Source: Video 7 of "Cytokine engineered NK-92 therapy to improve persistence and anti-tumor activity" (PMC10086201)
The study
The authors engineer the human natural killer line NK-92, which normally needs added IL-2, to carry IL-2 tethered to its own surface (MBP NK cells). They compare these with parental NK-92 cells in culture, with tumour cells and in mice.

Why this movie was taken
It is one of a pair (Videos 7 and 8) filming parental NK-92 or MBP NK cells with a spheroid of A549 human lung adenocarcinoma cells, used as a solid tumour model. From the order in the text this is probably the parental NK-92 one, but the file does not say so. NK cells are stained with CellTracker blue (blue); the spheroid is stained with calcein AM (green, live cells). Effector-to-target ratio 10:1. The spheroid sits in a hole in a PDMS guide block on a poly-HEMA-coated dish that limits movement and attachment. Single-panel confocal time-lapse; the printed clock runs from 00 to 23 hours. Frame interval and scale are not given.

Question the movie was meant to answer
How do the NK cells move relative to the tumour spheroid, do they enter it, and does the spheroid's live-cell signal or shape change over about a day?

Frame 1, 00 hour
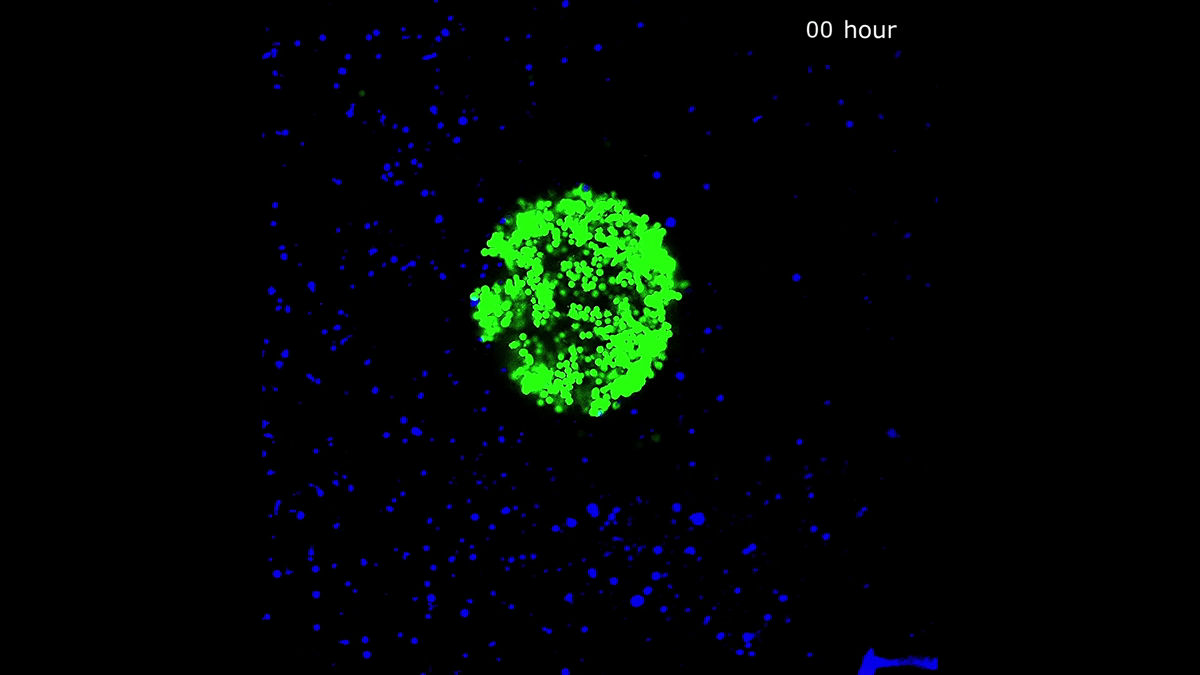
NK-92 cells, a human killer-lymphocyte line, have been placed around a spheroid of A549 lung carcinoma cells, and the two populations have barely begun to meet. NK cells are known to crawl until they touch a target, form an immune synapse and, if activating signals outweigh inhibitory ones, release perforin and granzymes that kill it. NK-92 cells also need IL-2 to survive and stay cytotoxic, so whether they supply their own (MBP) or not (parental, probably the case here) could decide how long an attack lasts. The spheroid adds the barrier of a solid tumour: killers must find it, hold on and work inward between adherent cells.

At the start the tumour is largely alive. Its cells have cleaved calcein AM and retained the product, which needs active esterases and intact membranes. They form a rounded mass of distinct cells, densest toward the rim. The dimmer gaps inside could be poor dye penetration, cells outside the optical section, or less viable tissue; one frame cannot tell.

Most NK cells are dispersed singly or in small clumps, unevenly around the tumour. Only a few touch its margin, where slight signal overlap may be contact or cells stacked in depth. None is clearly inside, though bright calcein could hide some.

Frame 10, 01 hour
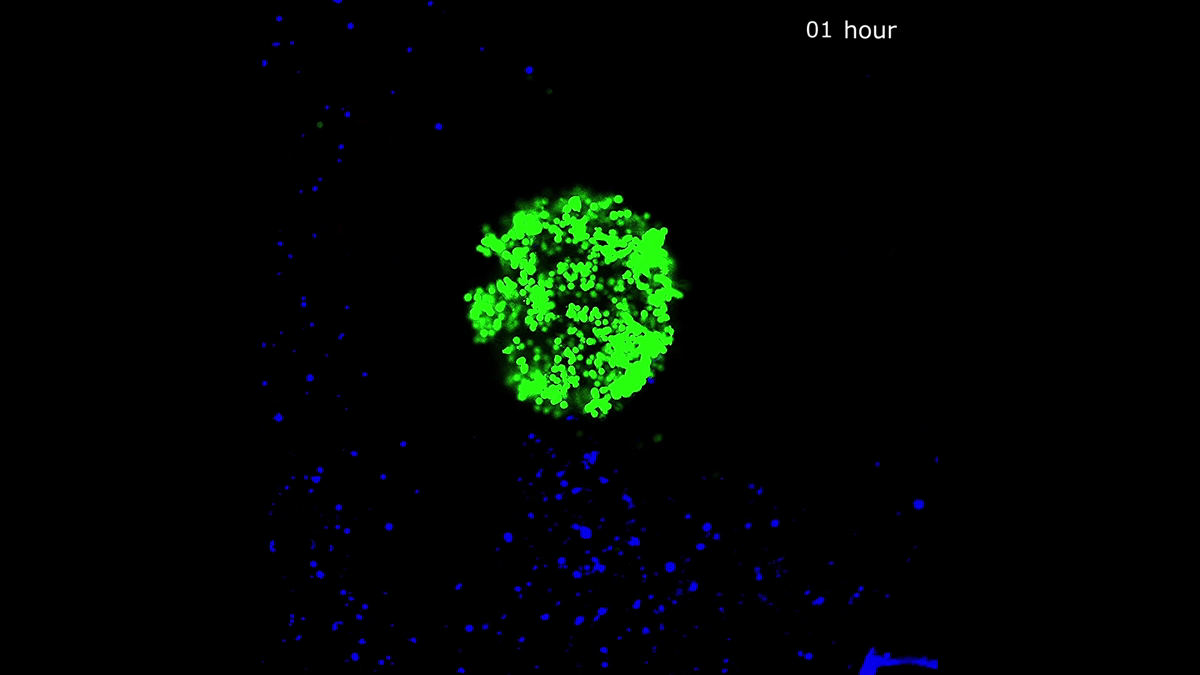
The NK cells have not yet mounted a sustained attack: most have shifted around the tumour without staying on it. They thin out sharply above and to either side of the spheroid, while those below form a loose tongue reaching almost to its lower edge. Neighbours changing position together suggests drift or settling in the medium more than chemotaxis, and poly-HEMA gives crawling lymphocytes little grip. Falling numbers therefore probably mean cells leaving the optical section, not dying. A couple of cells far from the tumour stay put, so not everything is carried along.

Most early margin contacts are gone, so they were probably brief touches or overlap in depth. One NK cell on the lower flank keeps its place late in the hour, a candidate for stable adhesion, though a synapse cannot be seen. None is clearly inside.

The A549 cells largely retain calcein, and the inner pattern persists. The upper rim and one side lobe look sparser and softer, with few NK cells there, so loosening, focus shift or dye loss is likelier than killing.

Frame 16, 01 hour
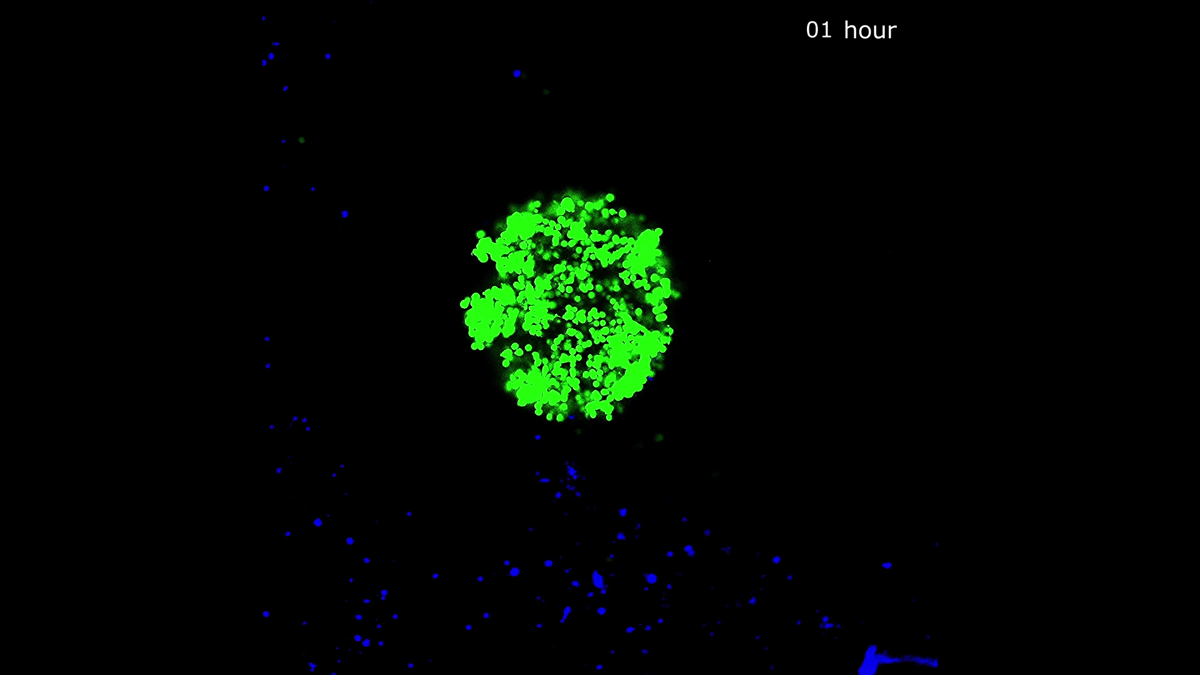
The NK cells are still failing to gather on the tumour, and fewer remain in the section around it. Their number nearly halves again, and the tongue beneath the spheroid thins to a small cluster. Early in the interval the cells beneath shift together away from the tumour by about a twentieth of its width, then almost stop. A shared movement that slows like this favours settling or residual flow over directed crawling, so the falling NK count says little about survival. A faint calcein-bearing body on one side moves outward and then comes to rest too. Elsewhere the cells move too far between images to follow one by one.

Against this drift, the NK cell on the lower flank and another at the bottom edge keep their places. They are probably adherent to the tumour or caught against it; neither has visibly moved inward, and the adjacent A549 cells keep their calcein.

The side lobe that had looked soft is now dense and sharply calcein-positive, while the opposite upper rim is thinner. Dead cells would not regain dye, so the earlier softening there was probably a focus effect, and the spheroid may be tilting or settling slightly. No killing is evident yet.

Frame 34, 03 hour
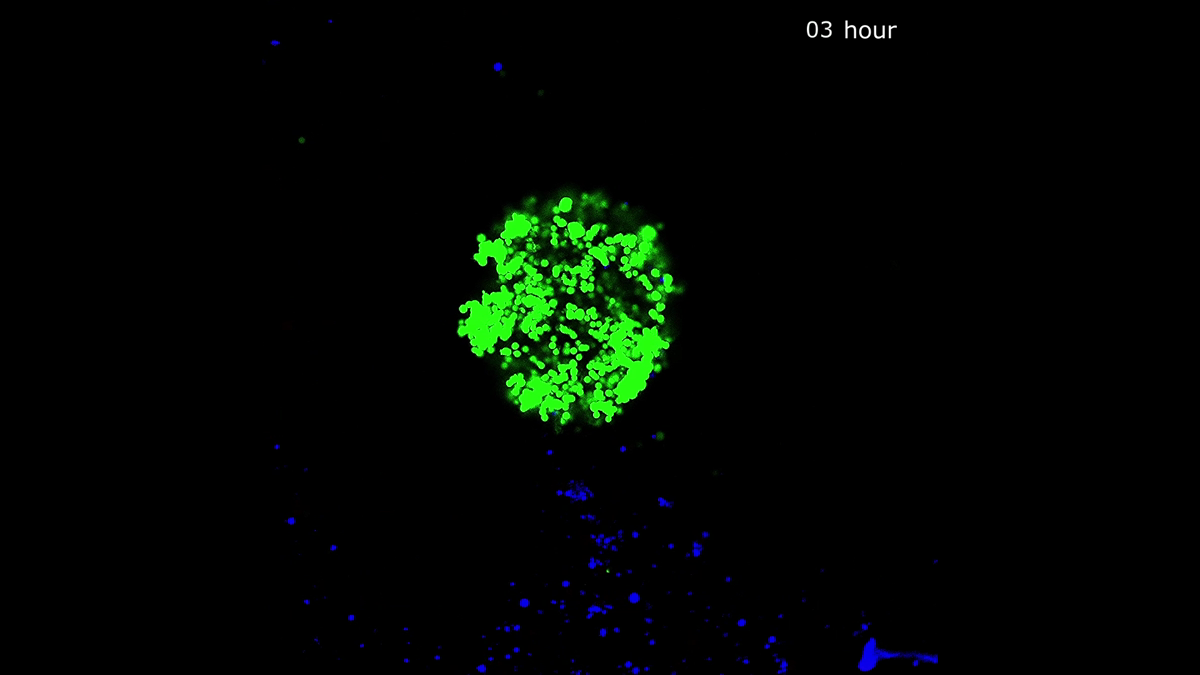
A few NK cells now hold positions on or within the tumour's outline, the first sign of possible entry, although most of the population still fails to gather there. One NK signal appears at about 2 hours among the A549 cells of the upper interior and stays at that spot for the rest of the interval; others settle later at the upper rim and adjoining flank, while the lower-flank cell remains. Such persistence favours adhesion over passing drift, but a cell above or below the spheroid could look the same.

Around these newcomers the A549 layer thins and calcein-poor gaps widen, mainly at the upper rim and adjoining flank. At the upper rim, NK and calcein signals overlap, then calcein fades and the NK signal remains. Local killing could do this, but the rim was already thinning before they arrived, and more NK cells come into view beneath the tumour over the same images. A shift of the optical section, or a tilt of the spheroid, would explain both together. The rest of the tumour largely keeps its dye.

NK cells beside the tumour become sparse, while those beneath form a looser column with small clusters. NK-92 cells normally clump in culture, so these may be sticking to each other rather than homing.

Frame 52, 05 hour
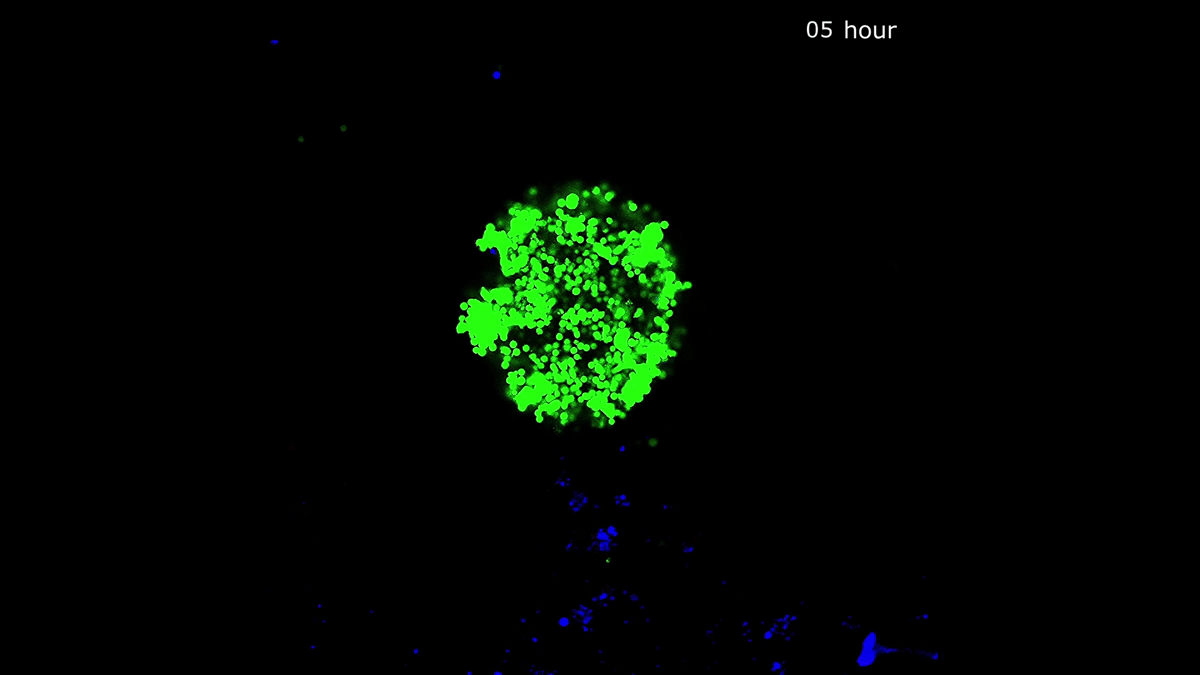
The tumour is still holding off the NK cells: contacts stay sparse and the A549 cells keep their calcein. One NK cell settles at about 4 hours in the notch above the side lobe and remains touching it to the end, the best candidate for firm adhesion here, yet the tumour cells beside it stay calcein-positive. The NK signals at the upper rim, opposite flank and interior can still be seen at 5 hours but are gone before 6. The interior one had kept its place for about three hours, moving with the spheroid, so it was probably held there; whether it lay inside, above or below cannot be told.

The upper rim and interior, where I had raised local killing, partly refill with calcein-positive cells. Dead cells would not recover dye, so tilting, settling or cell rearrangement explains that thinning better. The tumour's outline has also widened, by roughly 7% in area over these two hours.

Below the tumour, NK cells gather into tighter clumps, and a new group appears farther out, probably sticking to one another rather than homing. Visible NK numbers and dark gaps in the tumour rise and fall together from image to image, pointing to small changes in focal depth rather than death, so IL-2 shortage cannot be inferred.

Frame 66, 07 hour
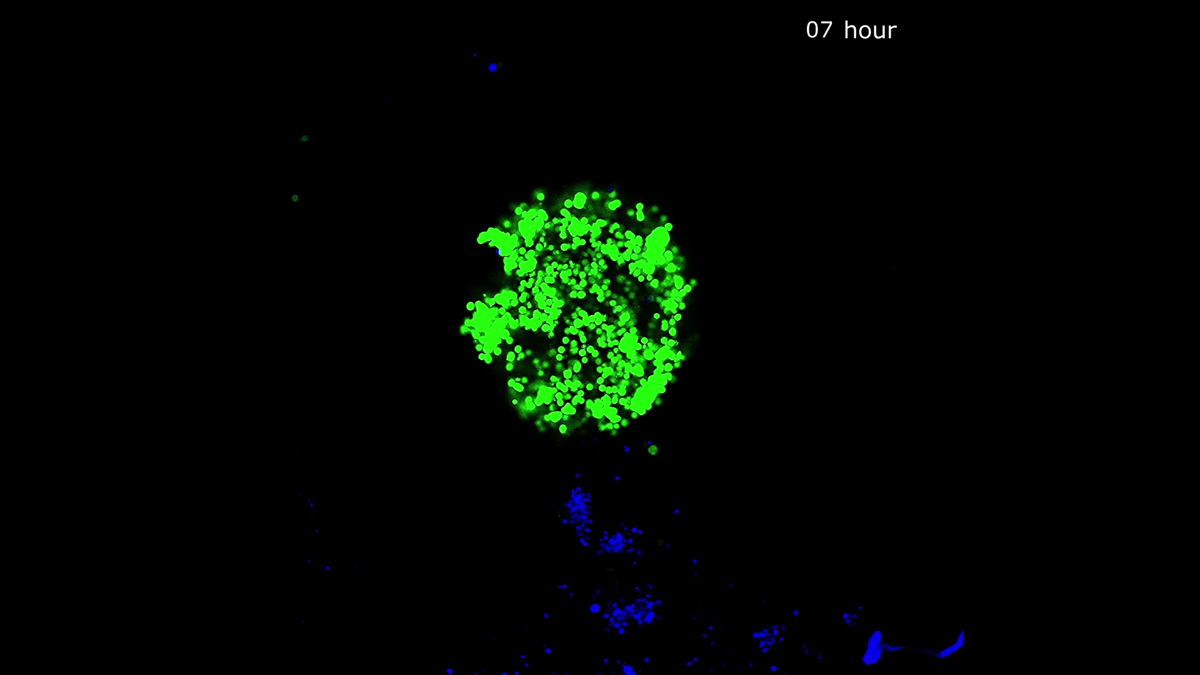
The NK cells are now sticking to one another rather than attacking the tumour. Beneath the spheroid, scattered cells draw together into a compact, elongated cluster, while a second one lower down stays loose until about 7 hours. NK-92 numbers take about two days to double in culture (PMC8926178), so proliferation cannot explain this; homotypic adhesion, probably helped by the non-adhesive coating, can. In the last images both clusters suddenly contain far more cells, the lower one more than twice its earlier area. The whole field jumps at the same moment, so much of that step is probably cells brought into the optical section by refocusing or disturbance, not adhesion that fast. The nearest cluster does not advance onto the tumour.

The NK cell in the notch has kept its place for over three hours and at the end moves with the spheroid, strengthening the case for attachment. It now overlaps calcein signal, yet the A549 cells beside it remain dye-positive, so contact has not visibly led to killing. A faint NK signal inside the opposite flank appears only intermittently and does not establish entry.

The lower rim and side lobe look slightly looser at the end, but this too coincides with the jump, making a focus change likelier than tumour loss.

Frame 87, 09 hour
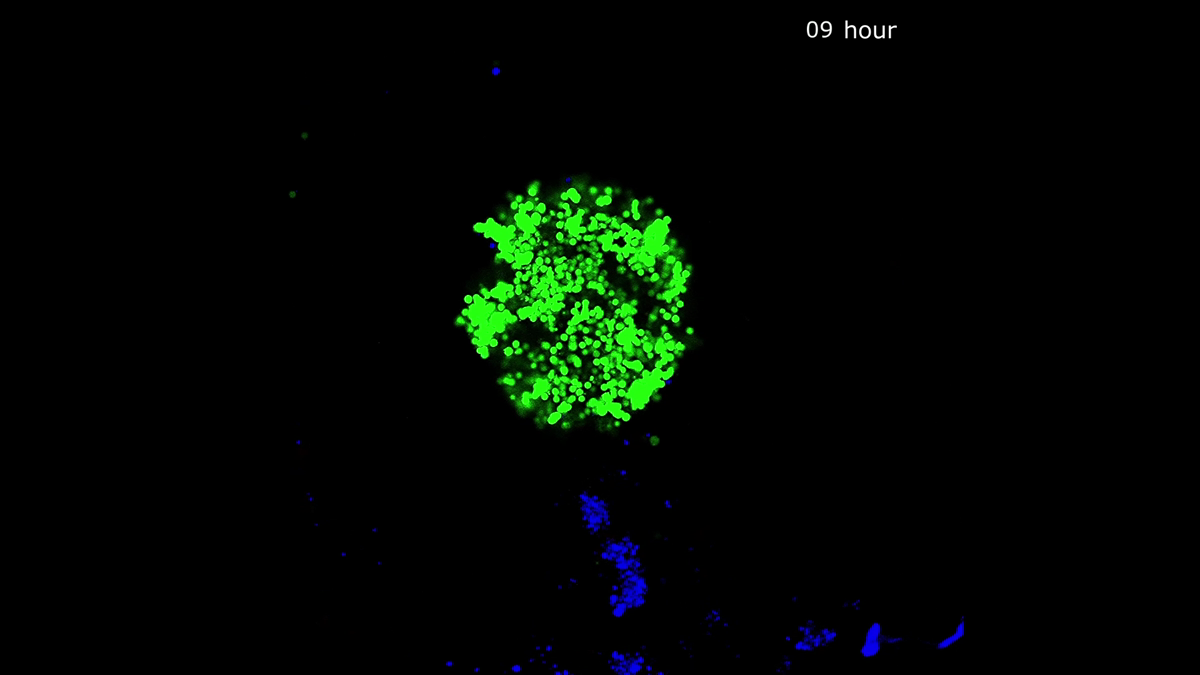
The NK cells are joining one another into larger aggregates, while the tumour remains largely intact. Beneath the spheroid, the lowest of three clusters tightens and moves up to its neighbour until, during the ninth hour, the two form a nearly continuous column. The cluster closest to the tumour also becomes rounder and shifts toward this column, without closing the gap to the A549 cells. This pattern fits homotypic adhesion, with crawling or gentle flow probably bringing the clusters together, better than homing. Merging would also lower the number of NK cells free to find targets.

The notch NK cell persists but now sits just outside the calcein signal it had overlapped, so it has not entered and its grip may be loosening. A second NK signal shows beside it at 9 hours, then a dim one under the tip of the projection above. Another dim NK signal recurs at the upper rim through most of the interval and may be a cell resting there; the one on the lower flank becomes clear only at the end, too late to judge. The A549 cells keep their calcein and arrangement; the slight thinning and filling between images follows the changes in focal depth, so it does not establish killing.

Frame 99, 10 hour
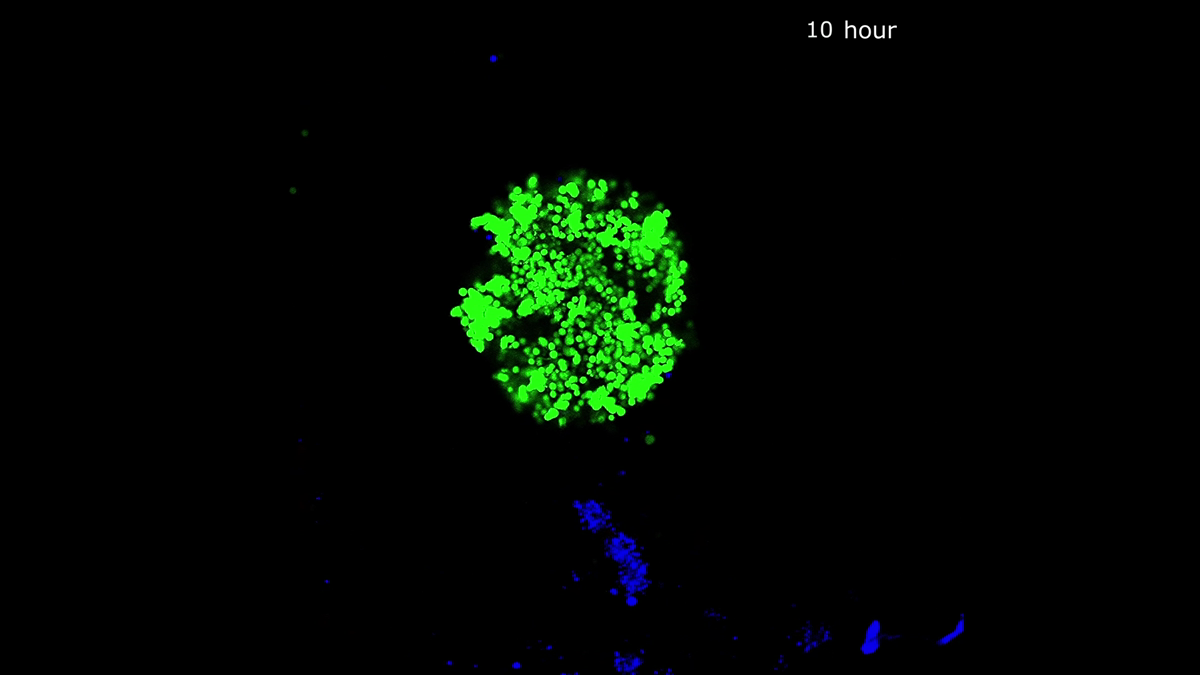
The contest remains a stalemate: the A549 cells stay alive as a coherent mass, while the NK cells continue to favour one another over the tumour. Beneath the spheroid, the NK cluster nearest the tumour closes most of its gap to the merged column, extending the homotypic aggregation. The joined cells stay clear of the tumour margin. The column also looks more speckled and scattered single NK cells become fewer, but distant clusters dim too, so cells leaving focus or losing tracker signal are likelier than death.

Two NK cells, in the notch and on the lower flank, hold their positions and shift with the spheroid. The lower-flank cell therefore deserves more weight than my last note gave it: it is probably attached. The notch cell now stands about half its own width away from the calcein-positive cells, so it may be tethered to something unseen in this section, or merely sheltered there. A third, dim NK signal hangs under the tip of the upper projection. None enters, and neighbouring A549 cells retain calcein, so contact has not produced visible killing. One calcein-positive cell on the side opposite the notch fades with no NK cell visible beside it; movement out of focus is the simplest explanation, though isolated death is possible.

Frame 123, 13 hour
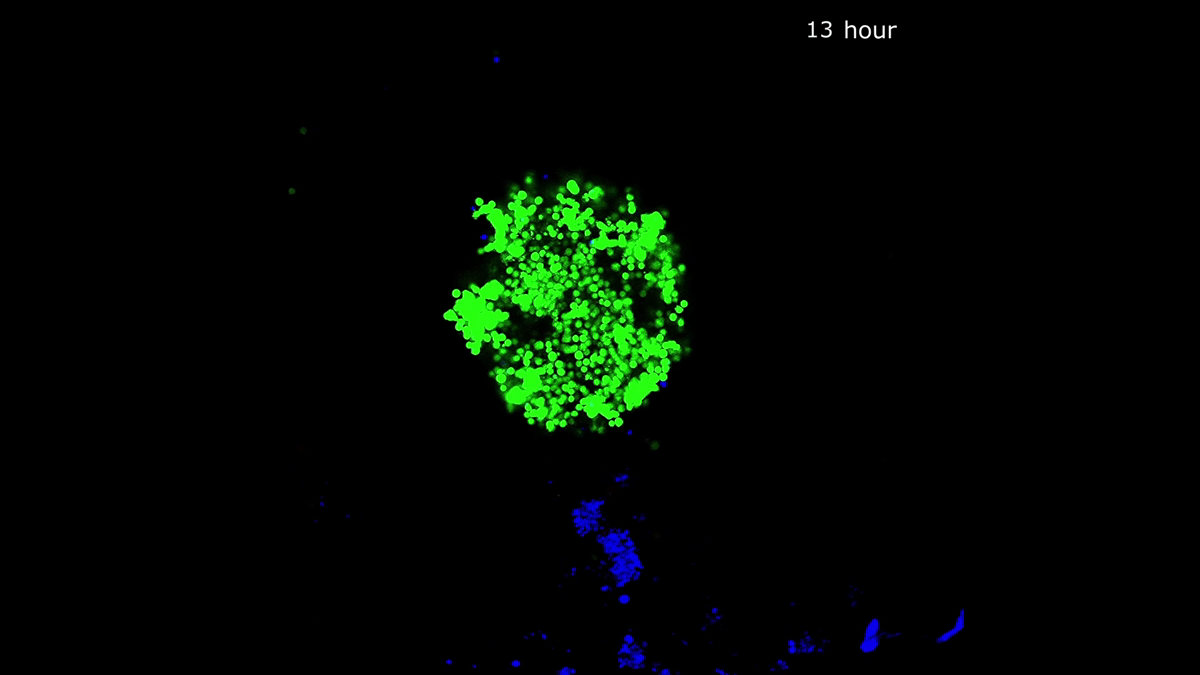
The tumour is picking up a few more NK contacts, but the A549 mass stays mostly alive. The notch and lower-flank NK cells keep their places as the spheroid shifts slightly, supporting association with it, although a narrow gap still separates the notch cell from calcein-positive neighbours. The dim NK signal at the tip of the upper projection brightens from about 12:40, and a faint one lingers at the upper rim. The projection then narrows and small calcein-positive specks appear beside it. Early local killing could do this, through blebbing or fragmentation, but so could cells rearranging or tilting out of the section.

A new NK signal, overlapping calcein, appears in the upper interior at about 12:20 and keeps its place at the end of a chain of tumour cells in every later image. It is a candidate for entry, unless it lies above or below.

The flank opposite the notch separates into more discrete, still calcein-positive cells: loosened packing, perhaps, rather than death. A detached calcein-positive body below the tumour dims, through dye leakage or focus shift.

Beneath the tumour, the NK column looks denser, but the nearest cluster remains distinct and does not advance. A few cells now lie between it and the tumour, yet homotypic adhesion still holds most visible NK cells away from targets.

